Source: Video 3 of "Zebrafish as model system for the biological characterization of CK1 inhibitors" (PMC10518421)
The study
The authors test small-molecule inhibitors designed against the human kinase CK1δ on the zebrafish versions of the enzyme, and examine living zebrafish embryos (TüAB wild-type strain) treated with these compounds or injected with morpholinos against csnk1da or csnk1db.

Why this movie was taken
It is one of a set of six heart movies covering inhibitor-treated and morpholino-injected embryos. This embryo was dechorionated and placed in 10 µM G2-3, an IWP-based CK1δ inhibitor dissolved in DMSO, from 24 hours post fertilization (hpf), with the solution renewed daily. The matching still figure shows hearts at 72 hpf, after 48 h of treatment; the age is not printed here. The embryo was immobilized in 2.5% methylcellulose and filmed on an inverted Leica DM IL LED microscope with a FLEXACAM C1 colour camera. Single panel, no fluorescent marker described. Frame interval and scale are not given.

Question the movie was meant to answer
What do the form and movement of the heart, and the state of the blood, look like in an embryo exposed to this compound?

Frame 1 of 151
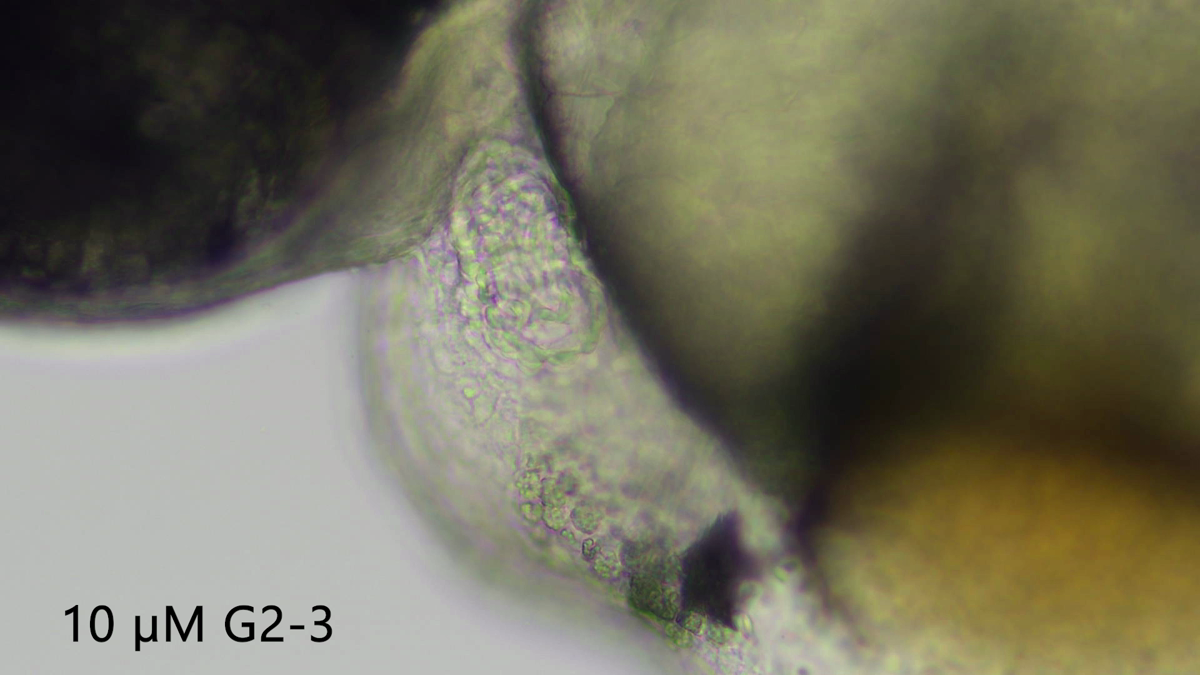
This is the heart of a zebrafish embryo, probably about three days old, lying in its fluid-filled pericardial cavity between the dark head and eye and the bulky yolk. Normally, blood enters the atrium from the yolk surface through the sinus venosus, passes the atrioventricular canal, and is driven by the ventricle into the outflow tract. A pacemaker at the inflow end starts each beat (PMC3473062), myocardial cells conduct it and shorten together, and the endocardium lines the lumen. By this age the heart has normally looped, setting the chambers side by side. The embryo has been in G2-3 since 24 hpf, so the drug was present during looping and chamber growth.

Here the heart is compact and elongated, with a mottled part at the head end and a rounded lower end showing nested wall profiles. A head-end ventricle and a lower atrium are likely but unproven. The mottling is probably bunched myocardial cells rather than packed blood, because the heart has none of the haemoglobin tint that fills the heart in the study's DMSO control movie. Tinted material instead forms a large blurred pool against the yolk, probably red cells held up on the venous side. The pericardial wall bulges well clear of the heart, more than in that control, suggesting oedema. The granular round cells beside a pigment cell are untinted and resemble cells in the control's pericardial wall, so they are probably not blood. A single frame cannot show beating or flow.

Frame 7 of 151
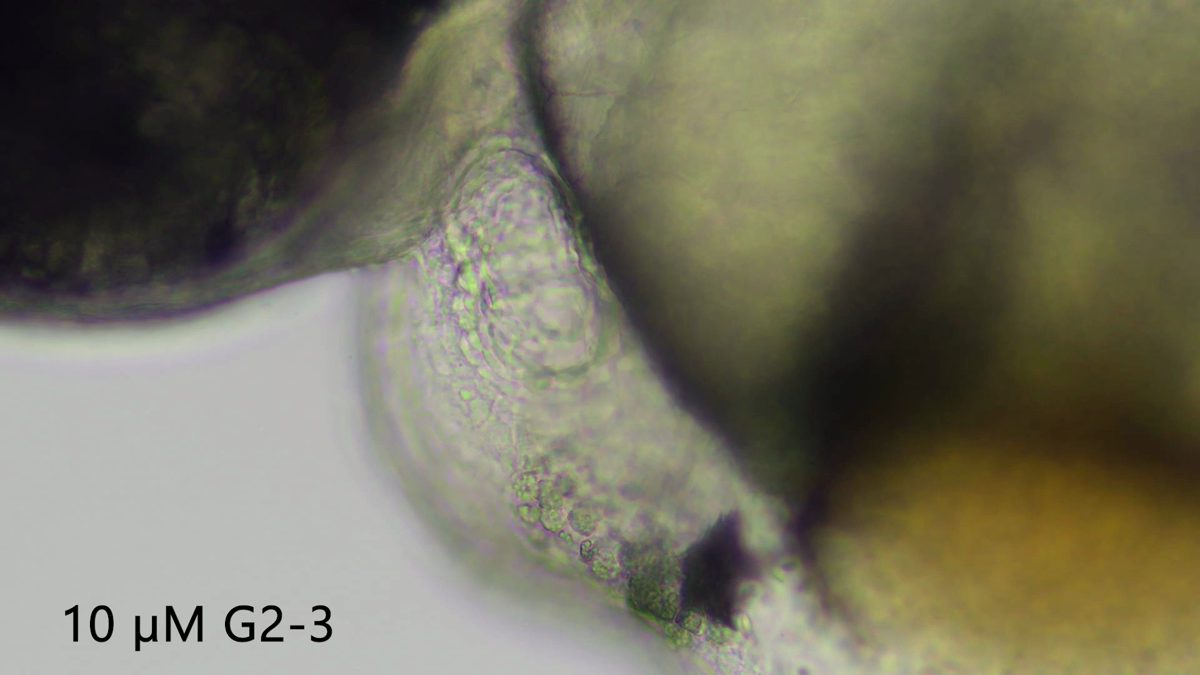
The heart is beating, and this interval catches its release. At first the lower chamber's inner lining is crumpled and the upper part is coarsely mottled, as expected late in a contraction. The lower chamber opens within about one frame into a smooth ring, then more slowly rounds out and extends into the pericardial space. The upper part stays mottled while that ring opens, loses its mottling over the next two or three frames, and broadens slightly. This is what diastole should look like: the myocardial cells lower their calcium, cross-bridges release, and the wall recoils as the lumen refills.

Lower part first, upper part second fits an atrium releasing before a ventricle, but one release is weak evidence. The loss of mottling fits wall cells bunched during contraction and then stretched, though a shift out of focus could contribute. I see no stream of blood cells entering the lumen, and no haemoglobin tint appears as it opens. The granular cells by the pigment cell stay in place, as resident wall cells should.

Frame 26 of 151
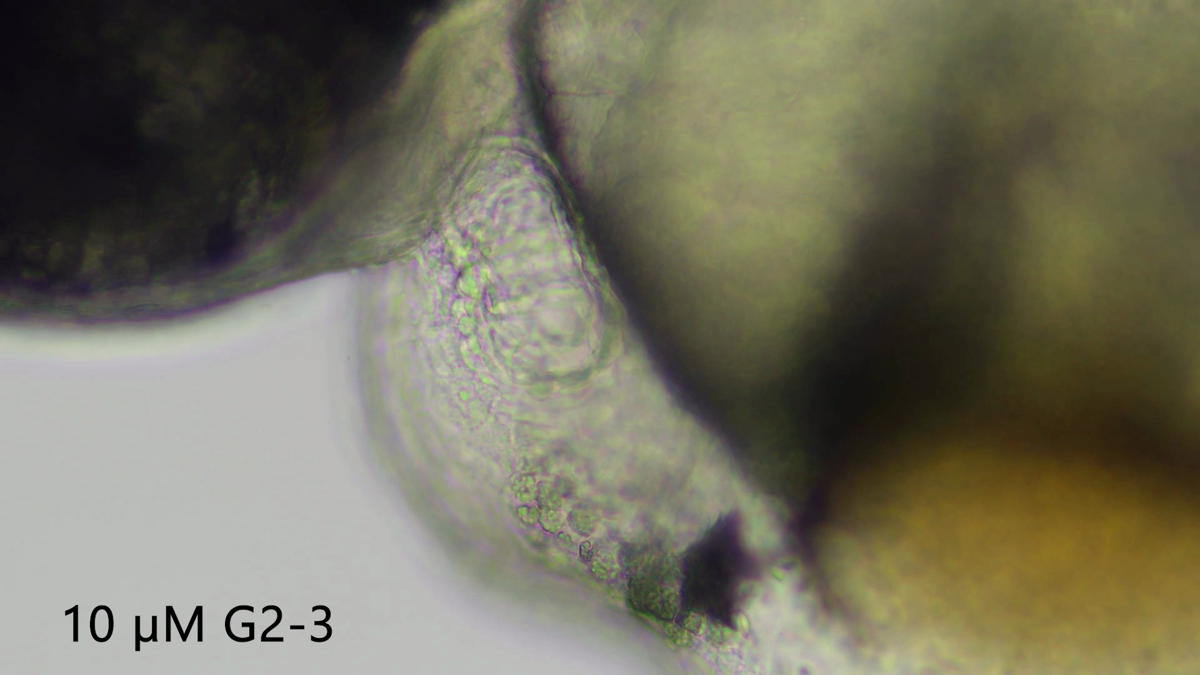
The heart stays in one long diastole, with the lower chamber loosening and filling a little further before resting. Most of the remaining widening comes early: its outer wall moves toward the yolk and its rounded tip extends slightly, then the shape barely changes. This is probably the tail of passive filling into slack myocardium, followed by a wait for the next pacemaker impulse. No squeeze appears anywhere in these 19 frames. The hearts in the study's DMSO and control-morpholino movies complete a beat about every 10 to 11 frames, so if the camera rate was the same, this pause already outlasts one normal cycle and points to a slow rhythm.

The wall at the tip now separates into an outer contour and inner rings, probably myocardium and endocardium with some matrix between. The bead-like cells along the pericardial side shift only slightly with the wall, so they are probably attached to it rather than circulating. No tinted blood enters as the chamber enlarges, while the pool against the yolk stays where it was, so what fills the lumen is probably pale fluid with few or no red cells.

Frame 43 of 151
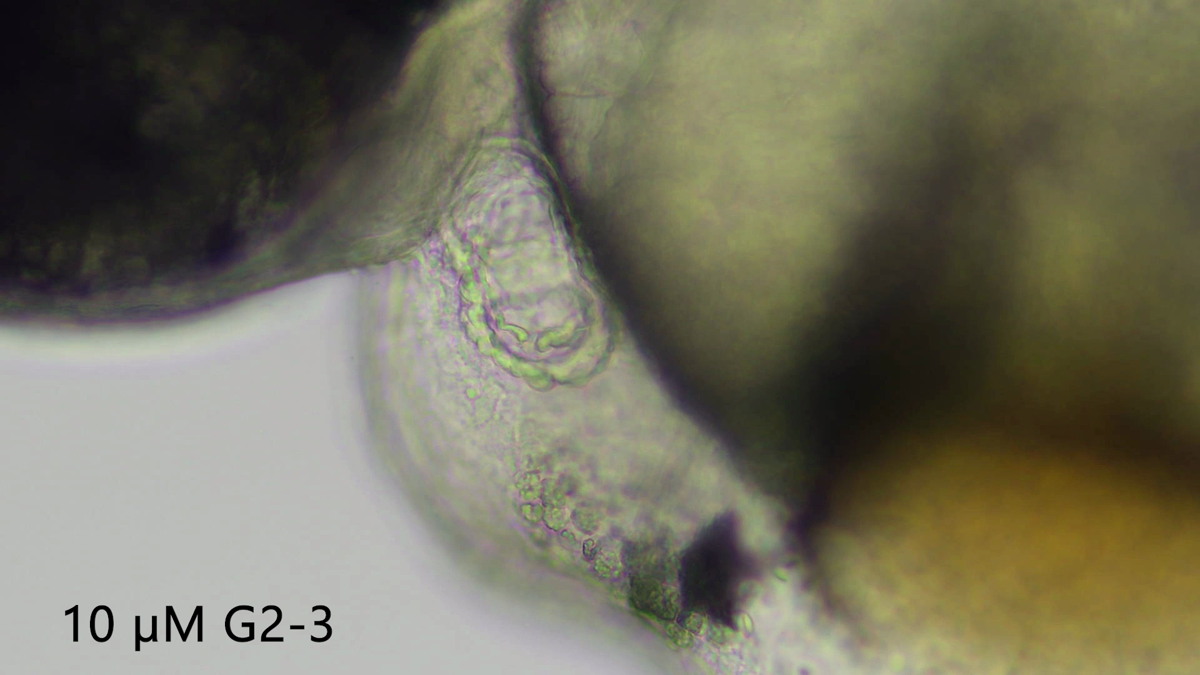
The heart contracts again after a long rest. The myocardium holds its relaxed shape almost unchanged through most of this interval, then the lower chamber tightens abruptly within about two frames. A pacemaker impulse has probably reached it, raising calcium in the muscle cells so they shorten together. The pericardial side of the wall draws inward while the tip hardly retreats. The lower chamber had stayed open for nearly 40 frames since its last release, longer than three whole beats in the study's DMSO movie, so the rhythm is markedly slow if both were filmed at the same rate.

Contraction makes the wall easier to read: a beaded outer rim, probably bunched myocardial cells, surrounds a pale gap and an inner lining buckled into two curved folds. The gap may be cardiac jelly, and the folds are probably endocardium, though valve cushions are possible. Some bead-like cells now line this rim, supporting their attachment, while fainter ones stay outside it. No blood cells are visibly expelled, so the heart is beating without evident blood-cell transport here.

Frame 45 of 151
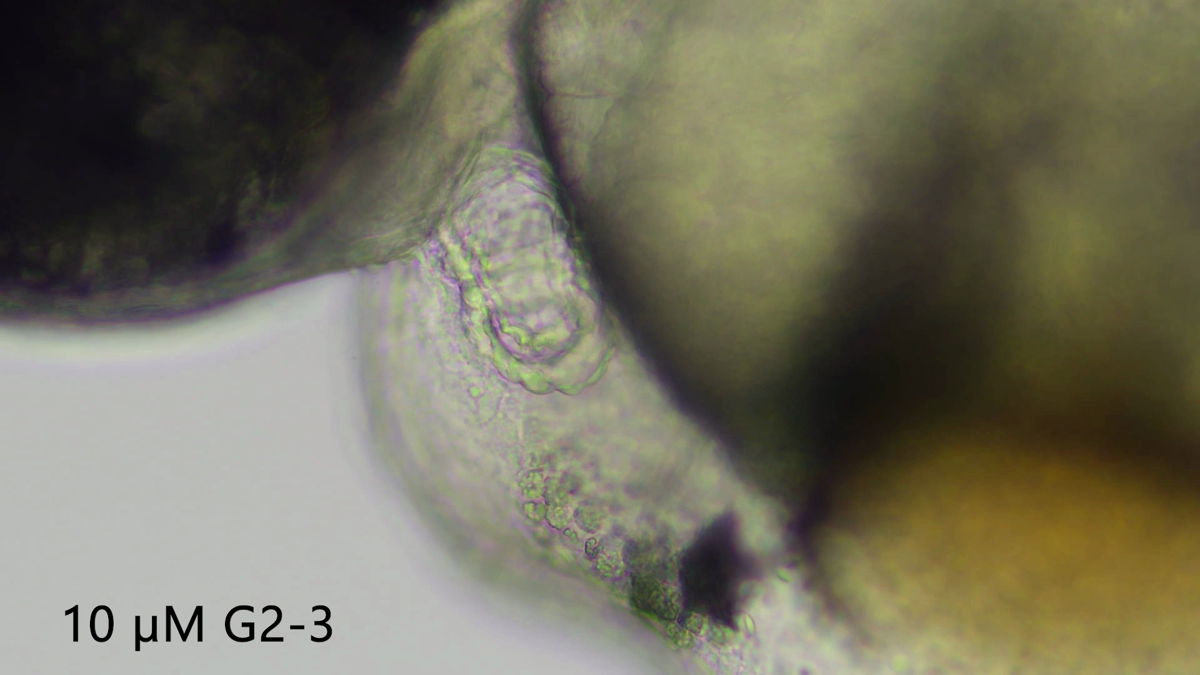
The contraction reaches deeper into the lower chamber: its inner lining closes further, and its muscle pulls the upper part toward the tip. The two folds that stood apart in the lumen come together within about one frame and then form a single crumpled band, as the inner ring narrows. The outer rim stays about as wide at the tip, so the pale gap widens, most clearly on the yolk side.

The gap is probably cardiac jelly. In tubular hearts this soft matrix acts as a filler that lets modest shortening of the muscle close much of the lumen (PMC6463132). Fluid between the layers or tilting of the chamber could look similar. The rim grows more scalloped, as expected of muscle cells that shorten and bulge at constant volume.

The upper part slides toward the tip by more than the tip itself moves, so the lower chamber is also shortening along its length. The upper part keeps its fine bands and has not turned coarsely mottled, so it is probably being dragged before its own muscle fires. No blood cells visibly leave the closing lumen.

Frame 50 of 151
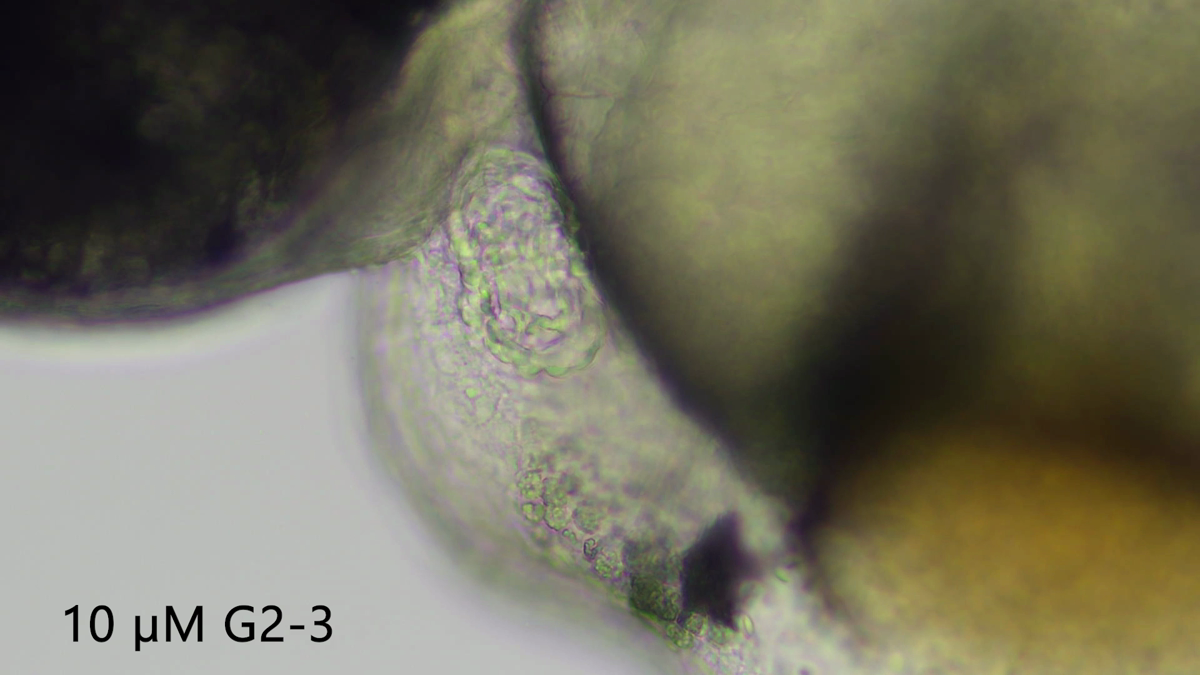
The contraction passes to the upper part. For about two frames the lower chamber holds its squeezed shape and the heart is nearly still. The upper part then breaks into coarse mottling and its pericardial side begins to draw inward, about six frames after the lower chamber first tightened. Its muscle cells have probably been activated after a conduction delay, which would put the lower chamber upstream, as an atrium feeding a ventricle. Direct compression by the lower chamber fits less well, because the second movement starts after the first has paused.

The lower tip, which earlier held its place, pulls back toward the head end over the same three frames, while the inner lining crumples into several irregular folds. The upper muscle is therefore probably tugging the lower chamber toward it, reversing the earlier pull, though late tension in the lower wall could add to this.

The pale gap persists, so the layers stay separated even when squeezed. No blood cells visibly cross between the parts, and the granular cells near the pigment cell remain still.

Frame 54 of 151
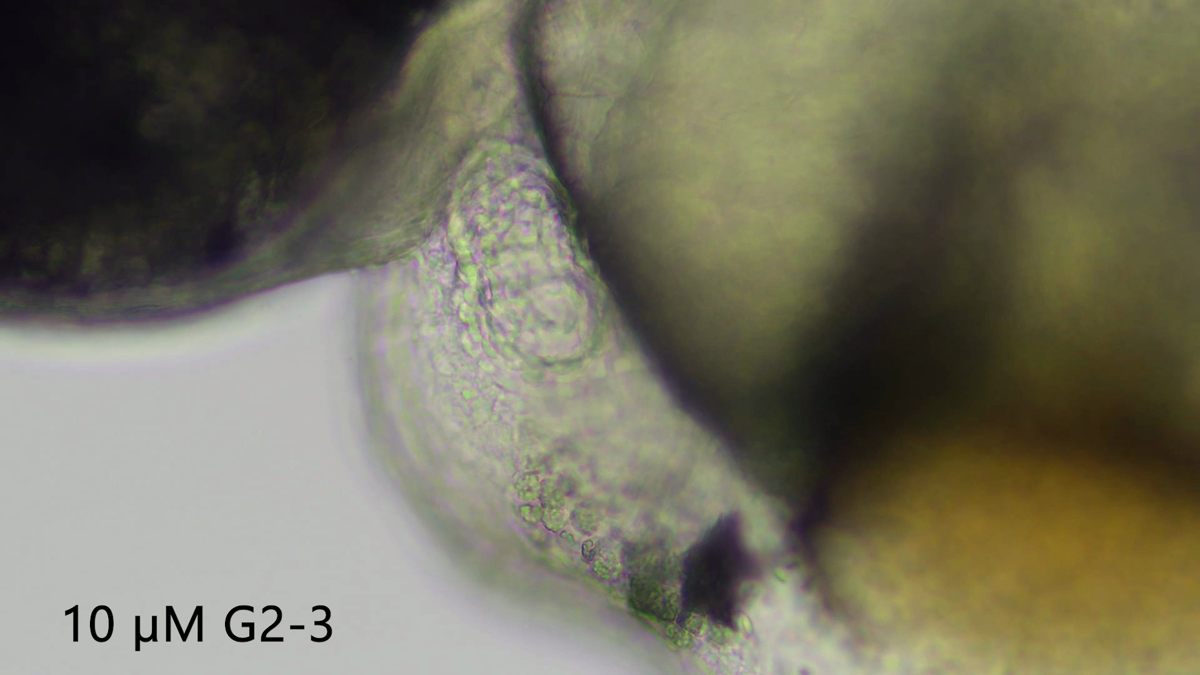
The lower chamber begins to relax while the upper part is still contracted. Over the last two or three frames, the crumpled inner lining unfolds into a smooth round ring, and the scalloped muscle rim evens out as its cells probably clear calcium and release tension. The tip does not extend again, so the lumen reopens mainly inside an almost unchanged outer wall. The pale gap thins as this happens, the reverse of the earlier squeeze and consistent with soft cardiac jelly being pushed back.

The upper part keeps its coarse mottling, with individual bunched cells even clearer, and near the head end it has narrowed by roughly a fifth from its resting width. That is hard to explain by focus alone and supports active shortening of its muscle. A lower chamber that contracts first and relaxes first fits an atrium upstream of a later-firing ventricle. The study's csnk1d-morpholino hearts also show coarse mottling in the contracted head-end ventricle. Tilting of the lower chamber could help round its ring.

No blood cells visibly enter the reopened lumen, and the granular cells near the pigment cell stay put.

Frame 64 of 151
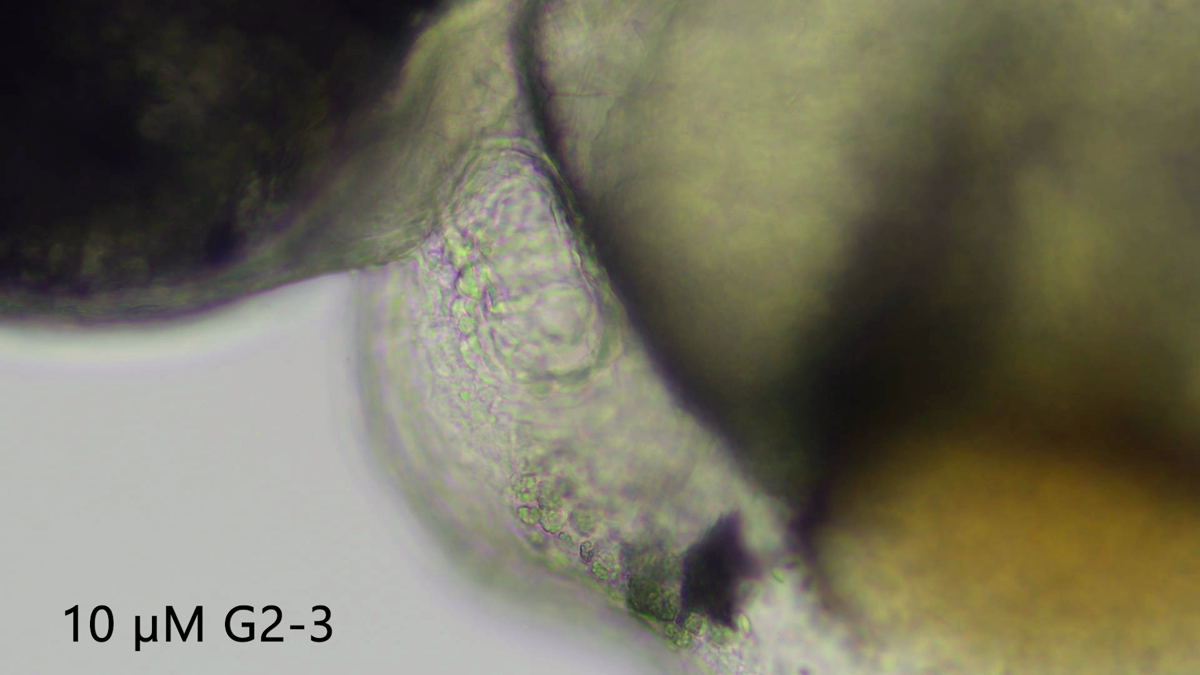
Relaxation now spreads through the whole heart. The upper part loses most of its coarse mottling within about three frames, just after the lower chamber began to reopen, and its wall moves outward as the bunched muscle cells probably lengthen again. It regains the width it lost, which supports active contraction there over compression or focus alone. Lower first, upper second, in both squeezing and releasing, fits an atrium feeding a ventricle, although a delay within one poorly looped tube would look similar.

The lower chamber's tip, which had held back, now extends into the pericardial space, and its yolk-side wall bulges outward. Most of this happens in the first five frames, then it slows, as expected when recoil and early filling give way to slack myocardium. The heart is thus returning to the same long rest seen before. No blood cells visibly enter with the expansion, and the granular cells near the pigment cell remain in place.

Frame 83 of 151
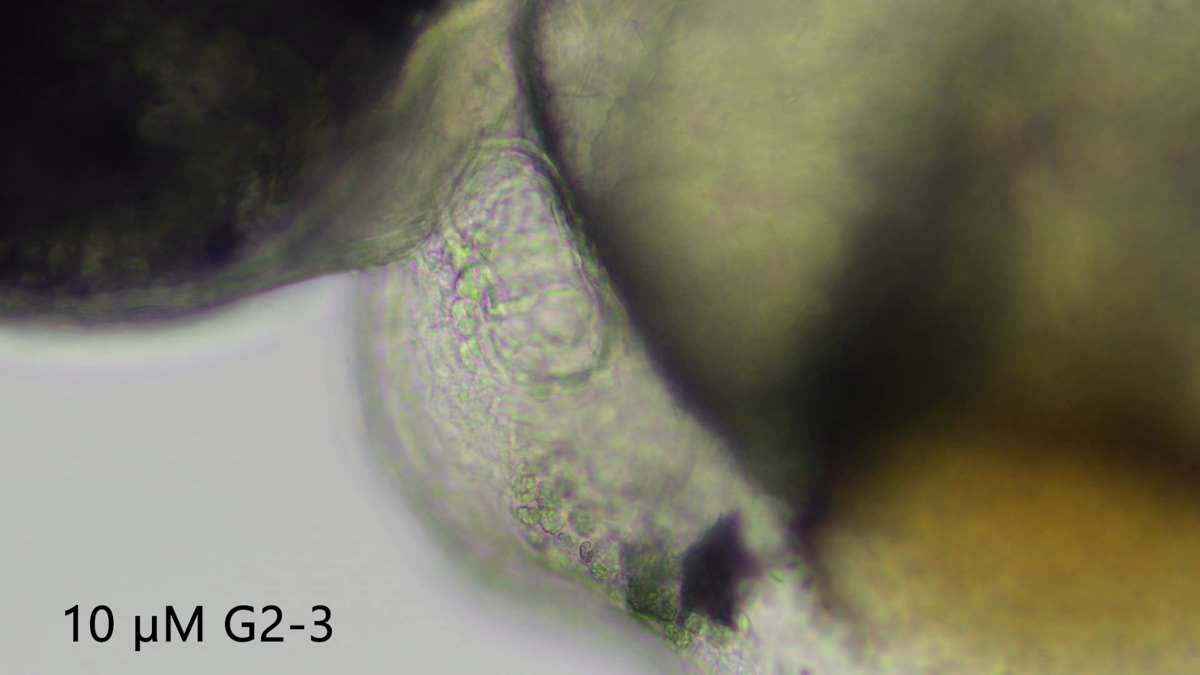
The heart is back in its long rest, and its muscle stays slack with no contraction in either part. The lower chamber loosens a little more early on, its tip and pericardial side easing outward slightly, and then holds almost the same shape. This repeats the previous diastole closely, so the beat looks regular in form: quick squeeze, quick release, long wait. The wait probably reflects slow pacemaker firing or impulses that fail to reach this muscle; the movie cannot separate these, nor show that G2-3 is the cause.

With the wall still, the bead-like cells on the pericardial side stand out as rounded bodies that keep their order, which again favours attached cells over circulating blood. No blood cells drift through the pale lumen, even during this pause when slow inflow should be easiest to follow. The granular cells near the pigment cell also stay put, and the pericardial bulge is unchanged.

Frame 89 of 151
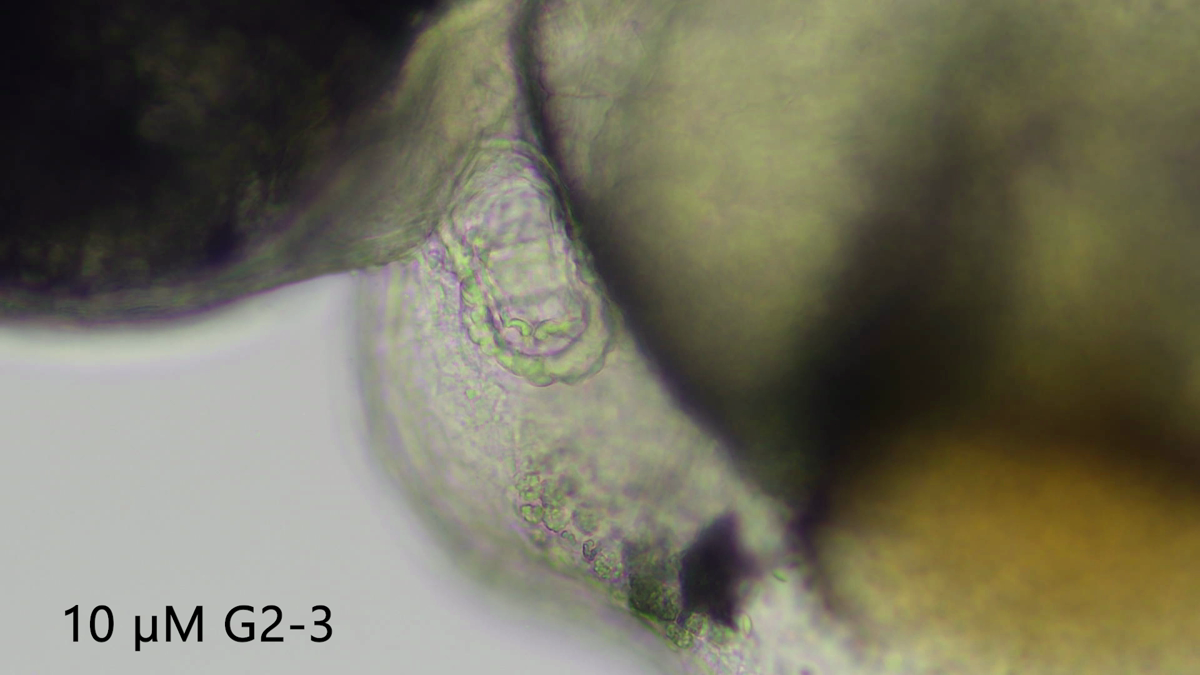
The heart fires its next beat, and again the lower chamber contracts first. After the myocardium stays slack for most of this interval, the rim at the tip begins to scallop, and within about one more frame the chamber squeezes, with its pericardial side drawn inward as the muscle cells shorten together. The upper part has not yet turned coarsely mottled, which supports the lower-first order and a conduction delay.

This contraction starts about 45 frames after the previous one, roughly four times the 11-frame cycle in the study's DMSO movie. At 25–30 frames per second it would be roughly 33–40 beats per minute. Wild-type embryos at 72 hpf beat about 170 times per minute (PMC13262856), which would fit the control at such a frame rate, so this heart is probably severely slowed. The frame rate itself is not stated.

The inner lining buckles into the same two arched folds, suggesting fixed creases or cushion-like tissue rather than random crumpling. Its side walls continue upward without an obvious constriction, keeping a poorly looped tube possible. No blood cells are visibly expelled.

